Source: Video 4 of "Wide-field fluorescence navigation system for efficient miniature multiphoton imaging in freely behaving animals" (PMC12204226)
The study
The authors combine a wide-field fluorescence microscope, used to find a target region through a cranial window, with miniature two- and three-photon microscopes carried on the head of a mouse.

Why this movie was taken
It tests the miniature three-photon microscope (1300 nm excitation) in the postsubiculum of a freely moving adult male C57BL/6 mouse. Neurons express the calcium sensor GCaMP6f from an injected virus (hSyn promoter; brighter when calcium rises). Left: camera view of the mouse in an 80-cm open-field box. Middle: greyscale fluorescence 670 µm below the cortical surface, with arrowheads numbering five neurons; scale bar 50 µm. Right: ΔF/F traces of those neurons, drawn in full from the start, with a moving vertical line as time cursor; bars 20 s and 100% ΔF/F. Acquired at 8.35 Hz (256 × 256 pixels), 35 mW after the objective, corrected for lateral motion and smoothed with a three-frame moving average. Replay is labelled 10×; the printed clock runs from 0 to about 1 min 59 s.

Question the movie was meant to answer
What can be seen of the fluorescence of individual neurons at this depth, over time, while the mouse is free to move?

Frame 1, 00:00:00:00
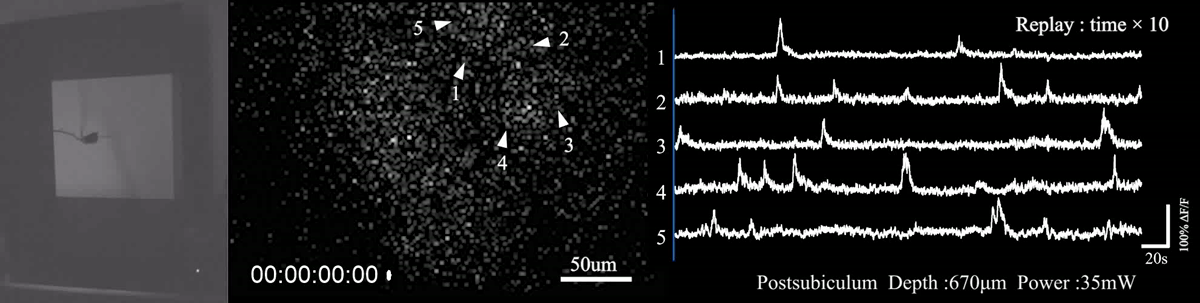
The neurons here belong to the postsubiculum, a parahippocampal region where, in mouse recordings, most excitatory cells fire when the head points in a particular direction (PMC11001581), combining a signal relayed through the anterior thalamus with visual landmarks. Such coding depends on real head turning, which is why the animal must be free to move. When a neuron fires, calcium enters through voltage-gated channels and binds GCaMP6f, which brightens; pumps and buffers then clear the calcium. At 8.35 Hz with three-frame averaging, each transient reports a burst or summed spikes, and most isolated spikes are probably missed, as in two-photon population imaging (PMC8060029). The test is whether single cells can be followed this way at 670 µm.

At time zero the mouse stands on the open-field floor with its tether at one end and its tail at the other, so its body points roughly toward the wall the tether comes from; the angle of the head on the body cannot be read. Most of the labelled population appears near resting calcium: fluorescence is a sparse speckle with no soma clearly outlined at the five arrowheads, though few detected photons could also hide dim cells, and a loose cluster between arrowheads 3 and 4 may be an unnumbered cell. At the cursor, neurons 1, 2, 4 and 5 sit near baseline, while neuron 3's trace has a small transient at the very start. The traces are drawn ahead, so later peaks are not current activity.

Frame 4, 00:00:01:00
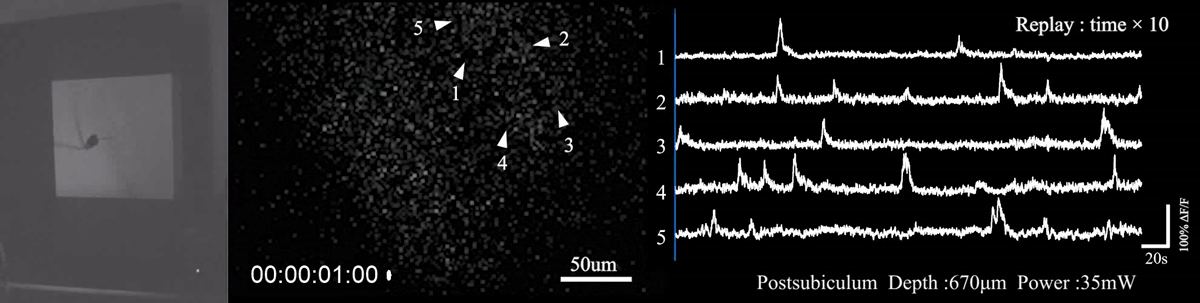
The mouse shifts posture on the spot: its body axis swings some tens of degrees one way and then the other, with the tether following, while it stays in much the same part of the box and keeps facing roughly the tether's side. Such a turn would be enough to change the drive to direction-tuned cells, although the head may turn more than the body.

The five neurons give no clear response. No soma rises out of the speckle at any arrowhead, and the cursor has barely advanced, with neurons 1, 2, 4 and 5 near baseline. Neuron 3's small peak lies at or just ahead of the cursor, so it may be about to rise, yet its soma is not resolved in the image. The loose cluster between arrowheads 3 and 4 has sunk to the level of its surroundings.

The whole field loses about a third of its brightness over this first second. Three-frame smoothing spans only about 0.36 s, so it cannot explain a fall that continues this long; a small axial shift or a change in light delivery is more likely than a shared fall in calcium, since the traces show none.

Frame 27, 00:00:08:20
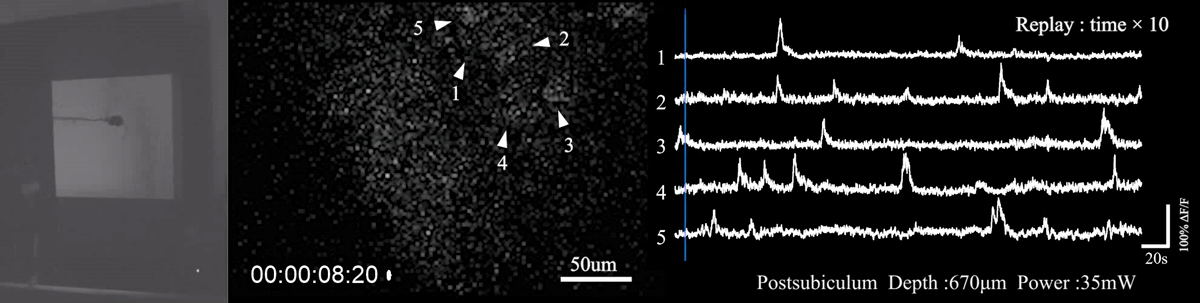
Neuron 3 has fired and is slowly recovering. Its soma starts to rise out of the speckle just before 2 s, is brightest at about 4.3 s as a compact patch beside its arrowhead, has a second, lower hump near 7 s, and at 8.7 s still holds roughly 40% of its peak rise, with the cursor on the falling side of the small peak. This supports the earlier guess that the cell was about to rise. A few spikes would make a much briefer GCaMP6f transient, so several seconds of brightness probably mean sustained or repeated firing, with calcium extrusion catching up between bouts.

The other four traces stay near baseline at the cursor, so this is one cell's calcium, not tissue motion or a shared brightness change.

Meanwhile the mouse walks and rotates in one direction through nearly two full turns, as its tail and tether show. Neuron 3 stays bright at every body heading in these turns. Overlapping decays would blur a narrow tuning, and the head can turn on the body, but this long event gives no simple match to body direction.

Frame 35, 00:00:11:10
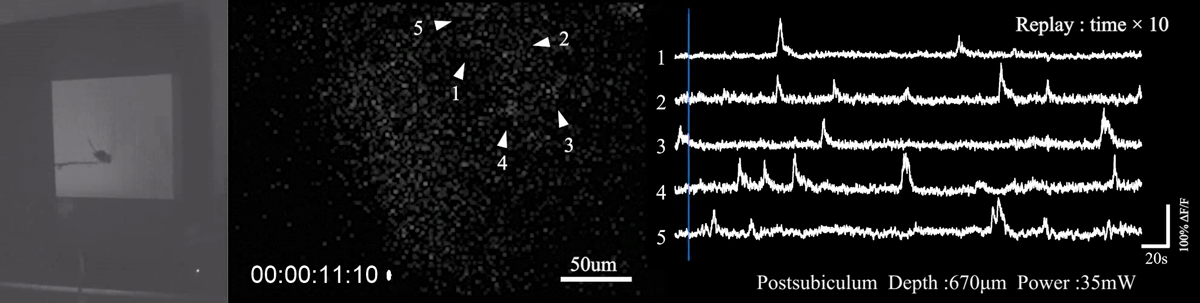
Neuron 3 is close to rest but has not quite reached it. Its soma stays visible near its arrowhead until about 11 s and then keeps only about a fifth of its peak rise, while its trace is still slightly above baseline at the cursor. Its firing has probably ended, leaving pumps to remove the last calcium and GCaMP6f to return to its dim state. Neurons 1, 2, 4 and 5 show no clear transient. A patch in the corner of the field, beyond arrowhead 2, is bright at about 10 s and is probably an unnumbered cell or process, with no trace to confirm it.

In under three seconds the mouse swings its body through nearly half a turn with only a brief hesitation, the tether following, yet the numbered cells give no new response. Silence through a turn is compatible with direction tuning, since a tuned cell fires only near its preferred heading, but also with untuned cells or with spikes too few to detect.

The whole field also dims over the last second or so while the other ΔF/F traces stay flat. That is more likely a small axial shift or a change in light delivery than a shared fall in calcium.

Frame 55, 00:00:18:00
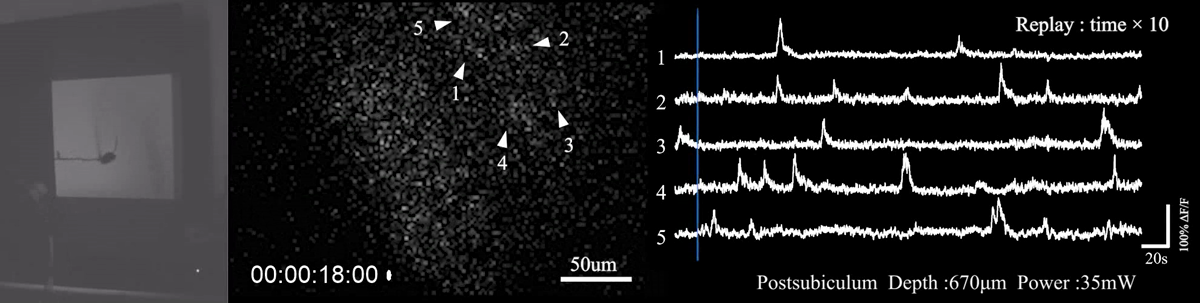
The five neurons stay quiet while the mouse turns through almost every body heading. Tail and tether show it rotating in one direction through nearly a full turn by about 16 s, then turning back by about a quarter turn in nearly one place. Neuron 3's remaining calcium clears during the first seconds, and no other soma brightens steadily at any arrowhead; a faint patch near neuron 4 flickers without a matching rise in its trace. Neuron 5 is also low, with small bumps just ahead of the cursor that have not yet been reached.

A population of direction-tuned cells would be expected to give sparse activity, since each fires over a limited range of headings. Yet a full turn should take a strongly tuned cell through its preferred direction, so silence here suggests that body heading alone is not enough to drive these five cells to a detectable level, or that single spikes were missed or the head pointed elsewhere than the body.

Diffuse fluorescence recovers, dips near 15 s and rises again across the field while the traces stay flat. Its reversibility supports the earlier non-calcium explanation, perhaps small axial shifts as the animal moves.

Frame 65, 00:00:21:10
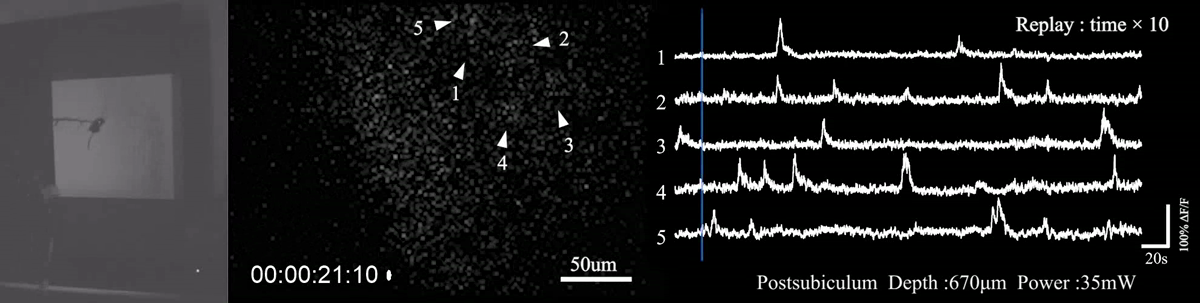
Neurons 1 to 4 remain near resting calcium while the mouse swings its body round through about 110° within about three seconds, with the tether following. Its tail goes from one side of the body to the other, so the body turns from facing the tether's side to facing partly away from it; how far the head turned on the body cannot be read. Neuron 5 is the one to watch: the cursor has reached the edge of its first small bumps, so a few spikes may be starting to load it with calcium, although no soma stands out clearly from the speckle there.

The faint patch near neuron 4 reappears at about 19 s, weakens and returns, yet that cell's trace stays low. It is therefore probably resting fluorescence or a neighbouring labelled cell seen through photon noise, rather than firing.

Fluorescence then drops across the field in under a second without a shared fall in ΔF/F. A small axial shift during the turn could explain this, but the movie does not separate it from changed light delivery.

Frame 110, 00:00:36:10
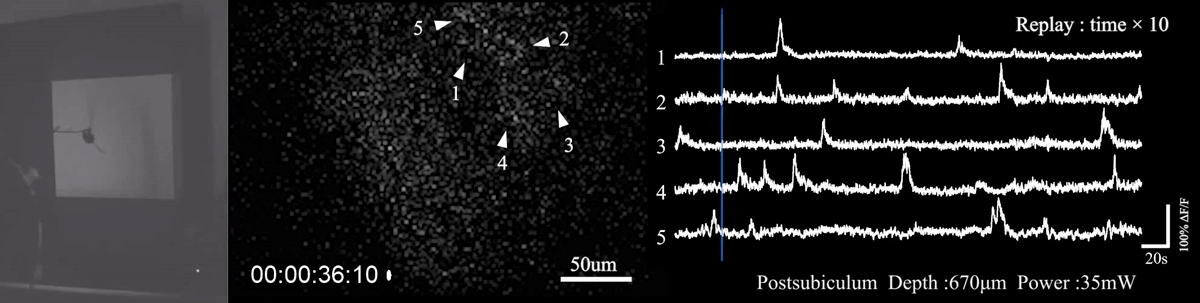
Neuron 5 has fired and is back near rest. Its earlier small bumps coincide with a faint patch at its arrowhead near 23–24 s, which is gone by 26 s. The soma then stands out as a compact bright spot by about 28 s, is brightest near 29 s as the cursor climbs the cell's first larger peak, and falls in steps to near baseline by 36 s. This supports the earlier suspicion of a few initial spikes, probably followed by a stronger burst that loaded more calcium before extrusion restored rest.

Neurons 1, 3 and 4 stay near baseline, so this is not a shared brightness change. An unnumbered patch about 40 µm beyond neuron 4, on the side away from neuron 5, brightens over the same seconds and fades by about 35 s. It has no trace, but the two cells may share input. Neuron 2's trace has a small rise at the cursor now, without a clearly resolved soma.

The mouse rotates in one direction through about two turns, then reverses. Both neuron 5 responses come as the body swings away from the tether's side through the next quarter turn, as a direction-tuned cell's might, but similar swings near 10 and 15 s gave no response.

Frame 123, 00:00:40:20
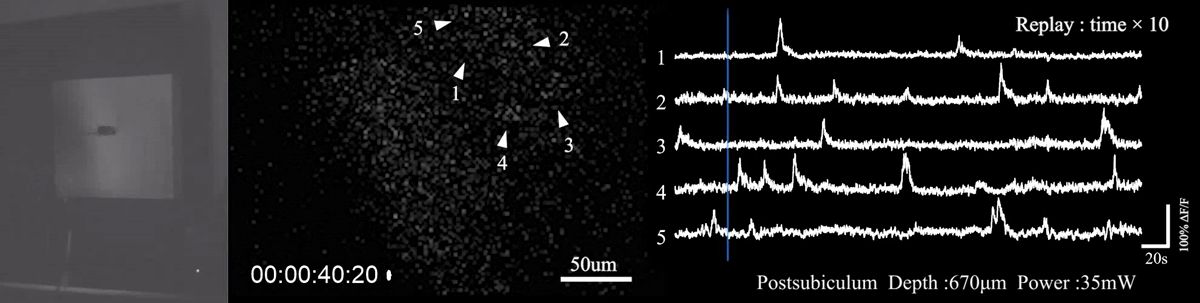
Neuron 2 has probably fired briefly and returned to rest. A compact patch brightens at its arrowhead near 37 s, just as the cursor passes the small rise noted earlier, weakens by 38 s, flickers up again near 39 s and is gone by about 41 s as the trace settles. This fits a few spikes, perhaps in two short groups, causing a modest calcium rise, in contrast to the stronger responses of neurons 3 and 5. The rise is small but exceeds the soma's noise, so the match between soma and trace is suggestive rather than firm.

The other four traces stay low. The patch near neuron 4 flickers again by 39–40 s without a matching transient.

Meanwhile the mouse pivots almost in place: tail and tether show the body rotating through about half a turn by 39 s, then turning back by roughly a quarter turn at the end. Neuron 2's brief activity falls early in this turn, as a direction-tuned cell's might, but one weak event cannot show tuning. The final field-wide dimming lacks a shared ΔF/F fall, so it is probably not calcium; a shadow also crosses the box then, though a simple loss of room light should not dim laser-excited fluorescence.

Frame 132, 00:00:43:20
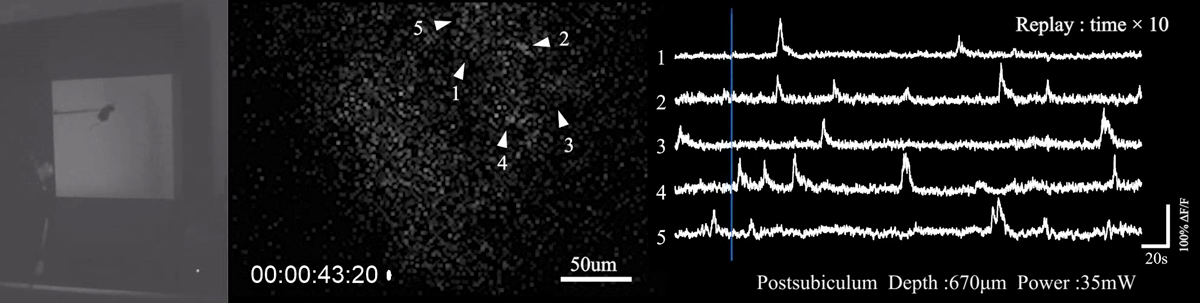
All five neurons stay near resting calcium while the mouse turns: their traces are flat at the cursor and no soma stands out persistently. Neuron 2 shows no further rise, which fits its weak event having ended. Neuron 4's first large transient lies a few seconds ahead of the cursor. The patch near its arrowhead is again faintly visible, but it has flickered before without a trace rise, so it cannot yet be called the start of firing.

The mouse's tail trails from one end and the tether meets the head end. Its body swings through more than a third of a turn by about 42.3 s, then turns back through most of a quarter by 43.3 s and nearly holds. The cells' silence could mean their preferred headings lie elsewhere, or that they are untuned or fired too little to detect.

Diffuse fluorescence recovers without a shared ΔF/F rise, again arguing against a population calcium change.

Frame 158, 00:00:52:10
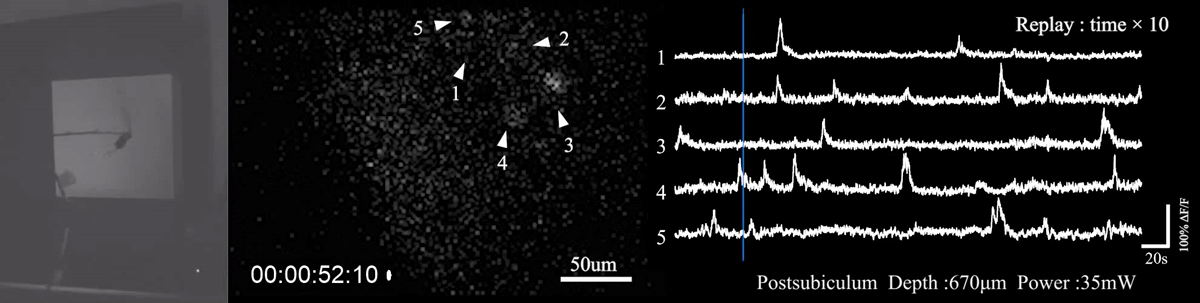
Neuron 4 has fired and is now recovering. Its soma begins to rise out of the speckle at about 47–48 s, stands out most at about 49 s, is dimmer by 51 s and is faint now, as the cursor crosses the first large peak onto its falling side. A few seconds of brightness probably reflect a burst or repeated spikes, followed by calcium clearance. The soma lies where the faint patch flickered before, so that patch was probably neuron 4's own resting fluorescence.

A second compact patch, just beyond neuron 3's own soma as seen from its arrowhead, appears by 51 s and grows brighter as neuron 4 fades. Its centre lies only about 6–7 µm from neuron 3's, but neuron 3's trace is flat and the tissue has moved less than that, so this is probably an unnumbered neighbour at a slightly different depth.

The mouse first rotates one way through about three-quarters of a turn, reverses near 48 s, and turns back the other way. Neuron 4 fires around this reversal, with the body facing the tether's side; the neighbour takes over once the body has swung to face away from it. Two cells with opposite preferred headings would behave like this, but position, movement or coincidence could explain it equally well.

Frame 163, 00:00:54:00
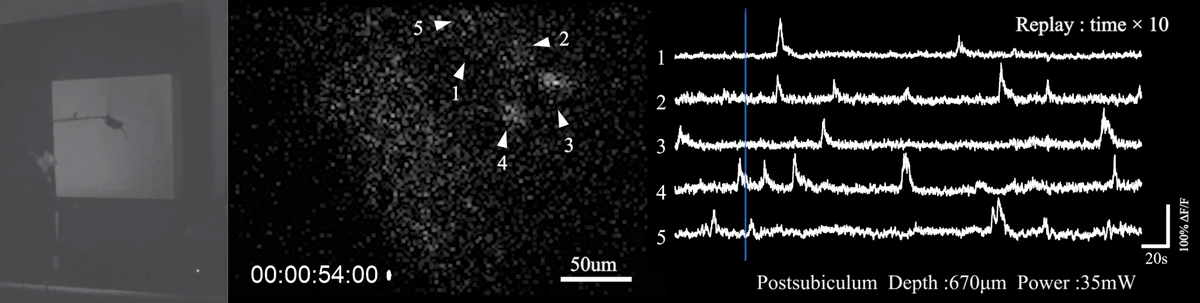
The unnumbered neuron beyond neuron 3 is still active while the mouse turns. Its soma stays compact and becomes clearest at about 53–53.7 s, then looks slightly weaker at 54 s. Neuron 3's trace remains flat, which supports assigning this calcium signal to a neighbour. Brightness sustained for about three seconds probably reflects repeated spikes, since GCaMP6f would normally fade sooner after a single brief burst.

Neuron 4 is still near the foot of its transient. Its soma is visible again near 53 s, dims, and is faintly visible at 54 s, but its trace shows no new large peak at the cursor, so this is probably residual calcium and resting fluorescence seen through photon noise. Neuron 5's next small peak lies just ahead; neurons 1 and 2 are quiet.

The mouse's body swings through about a quarter turn within a second or so and settles along a new line. The neighbour stays bright through this swing, so it is not confined to one body direction, although slow calcium decay can blur a narrow tuning response and the head may turn less or more than the body.

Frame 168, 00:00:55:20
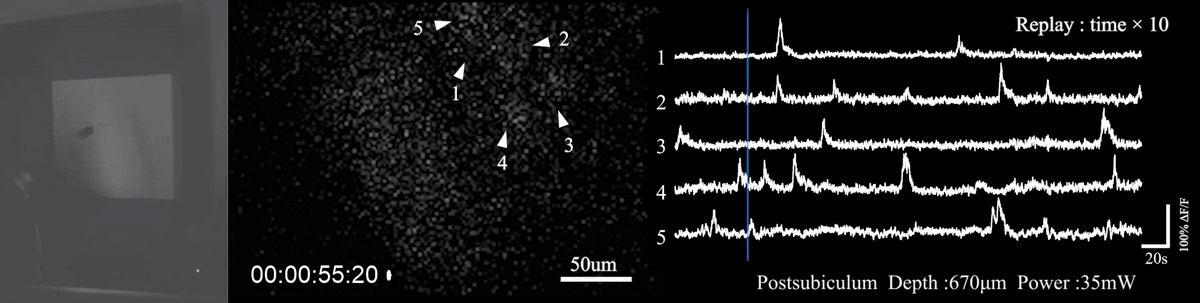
The unnumbered neuron beyond neuron 3 has probably stopped firing and is clearing its calcium. Its compact soma weakens stepwise from 54 s and is almost lost in the speckle by 55.3 s, while the diffuse fluorescence around it persists, so a general loss of signal is unlikely to explain the fading. A decline over about a second suits GCaMP6f decay after spikes cease. Neuron 4 also sinks back towards rest, and neurons 1 to 3 stay quiet. Neuron 5 is now at the foot of its next small peak; slightly denser speckle beside its arrowhead may be the start of that rise, but it is too weak to be sure.

Meanwhile the mouse walks with its tail trailing, and its body axis turns steadily, probably through several tens of degrees. The neighbour's fading during this turn would suit a cell leaving its preferred heading, but firing may have ended earlier, and movement or position could explain it too.

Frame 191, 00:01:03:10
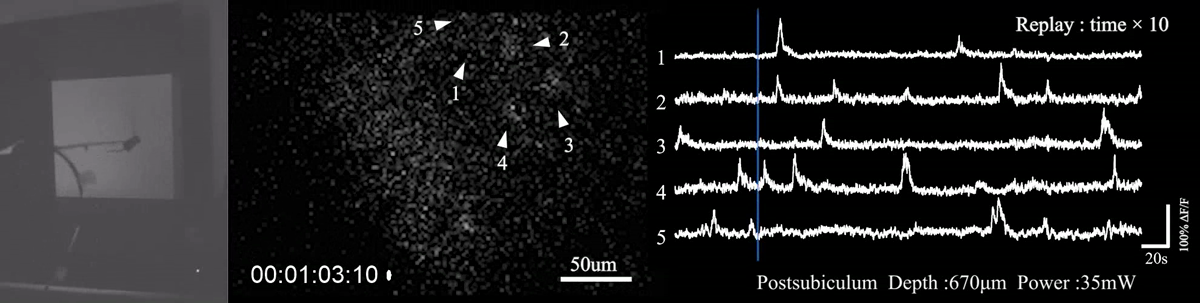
Neuron 5 has fired briefly and returned to rest. A cluster of brighter signal gathers beside its arrowhead at about 57–58 s, as the cursor crosses the cell's small peak, then fades into the speckle by about 61 s as the trace falls. This supports the earlier hint of a rise. The peak is smaller than the one near 29 s, so probably fewer spikes loaded less calcium.

Neurons 1 to 4 stay near baseline. Far from the numbered cells, within the diffuse fluorescence, an unnumbered patch has been brightening since about 59 s and is at its clearest now, probably another active cell without a trace. The neighbour beyond neuron 3 shows at most a weak return.

The mouse rotates about a quarter turn by 58 s, nearly holds that line until 61 s, then turns through roughly another quarter or more and crosses the box. Neuron 5 responds during the first quarter turn, as the body swings away from the tether's side, the same swing that accompanied both its earlier responses; it then fades while the body line holds. Direction tuning with adaptation, turning itself, or unseen head movement could all contribute, and since similar swings have passed without a response, body direction alone does not explain it.

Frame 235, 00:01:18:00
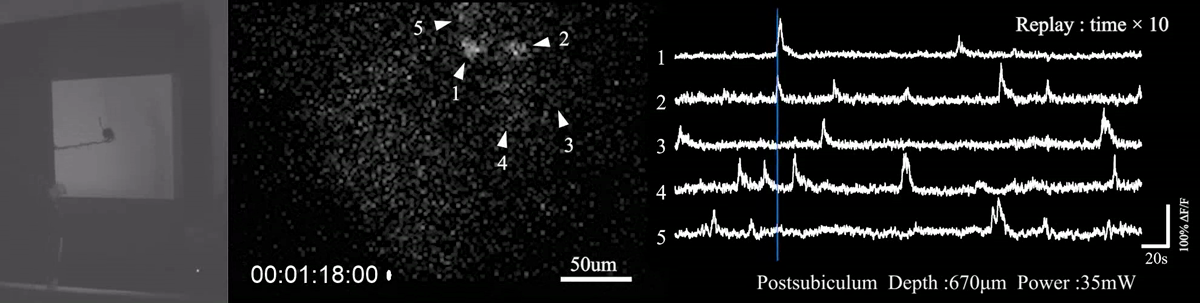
Neuron 4 has fired again and returned close to rest, and neurons 1 and 2 are now active together. Neuron 4's soma is indistinct at about 65 s, compact and brightest near 68 s, weaker but visible at 71 s, and lost by about 74–76 s, after the cursor has crossed its second peak. Some brightness outlasting that peak is probably residual calcium or a few late spikes. The far unnumbered patch in the diffuse fluorescence fades by about 67 s, and the neighbour beyond neuron 3 does not refill.

By 78 s, two separate somata stand out at arrowheads 1 and 2, absent at 76 s, as the cursor reaches both cells' peaks; neuron 2 is near its maximum while neuron 1 is still rising. Neurons 3 and 4 do not brighten, which argues against a shared axial shift. The co-activation probably reflects common input or overlapping preferred headings, though neuron 2 was active alone, weakly, near 37 s.

Neuron 4's second burst comes as the body swings away from the tether's side, roughly opposite to its heading during the first burst, so body direction does not explain both. The mouse then rotates through more than a full turn and has almost stopped when neurons 1 and 2 light up.

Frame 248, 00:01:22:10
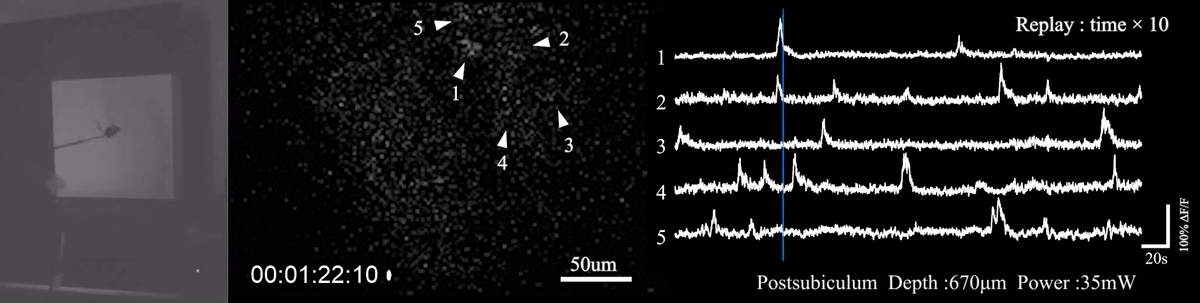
Neurons 1 and 2 have fired together but not in lockstep. Neuron 2 peaks at about 77.3–78 s, has lost about half of its rise by 80 s and merges with the speckle by about 82 s, while neuron 1 goes on gaining calcium. Neuron 1's soma is brightest at about 79.3–79.7 s, still strong at 80 s and dimmer at 81 s, and now keeps about a third of its peak rise as the cursor moves down the falling side of its largest peak. Neuron 1 probably fired a longer or stronger burst, with extrusion now taking over. This refines the last note: the two cells begin almost together and may share an input, but their activity only partly overlaps, so any shared tuning would be offset or broader in neuron 1.

The mouse stays almost still, with one body heading, until about 81.7 s, then stretches and reorients, swinging the tether. Both cells rise and begin to decline before that visible change, so the body movement did not trigger the decline, though small head turns could be missed. Late field-wide dimming may exaggerate the fading, but the trace also falls. Neurons 3–5 stay quiet.

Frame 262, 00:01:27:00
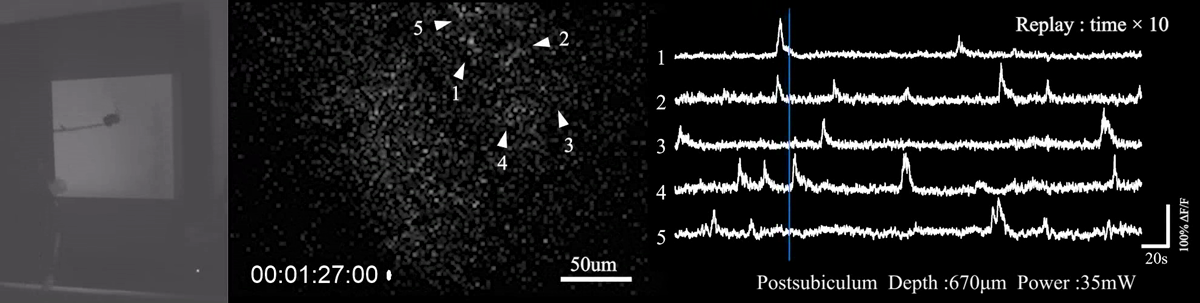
Neuron 1 has nearly, but not quite, cleared the calcium from its largest burst. Its soma keeps close to a third of its peak rise until about 84 s, then falls to a small spot at the arrowhead holding little more than a tenth at 87 s, as the cursor moves along the low tail of the peak. Diffuse fluorescence recovers over the same seconds, so the dimming noted earlier cannot explain this loss. The lingering tail probably reflects slow extrusion after a strong calcium load, perhaps with a few late spikes.

Neuron 2 stays at rest, and neurons 3 and 5 show no clear transient. Neuron 4's next large peak lies a few seconds ahead. Denser speckle around its arrowhead comes with the general recovery and forms no compact soma, so firing has not visibly begun.

The mouse stays in nearly the same place but turns: its body swings through roughly a quarter turn by 83 s, holds for over a second, then turns most of the way back. No cell gives a new burst, and neuron 1 does not refill. Head angle may differ from the body line, so this does not rule out tuning, but a turn of this size is not by itself enough to activate these cells.

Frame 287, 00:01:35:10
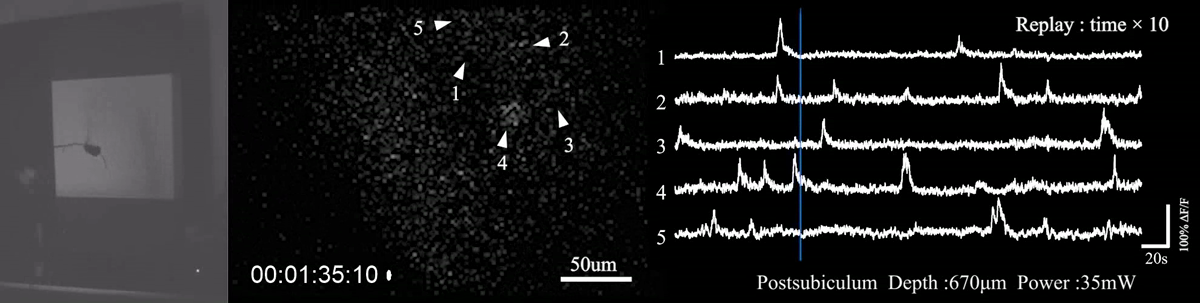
Neuron 4 has fired a third time and is now clearing its calcium. Its soma is still indistinct at about 88 s, stands out as a compact patch by 89.7 s, is brightest at about 90.7 s, then weakens, and still keeps about a third of its rise now, as the cursor crosses its third large peak. The rise takes about two seconds and the fall is already longer than four, which probably reflects a burst that loaded calcium quickly, followed by slower extrusion and perhaps a few late spikes. The whole field dims at about 92.7 s and again now, but the soma remains weaker at 94 s when the field partly recovers, so most of the fading is real.

Neurons 2, 3 and 5 stay near baseline and neuron 1 completes its recovery, so neuron 4 is active alone.

The mouse reorients in nearly the same place as the soma brightens, with its body pointing away from the tether's side, then turns further and walks across the box as it fades. That is close to the heading at part of the second burst but roughly opposite to that at the first, when it faced the tether's side. Body direction alone therefore does not set this cell's firing; position, movement and head angle also differ.

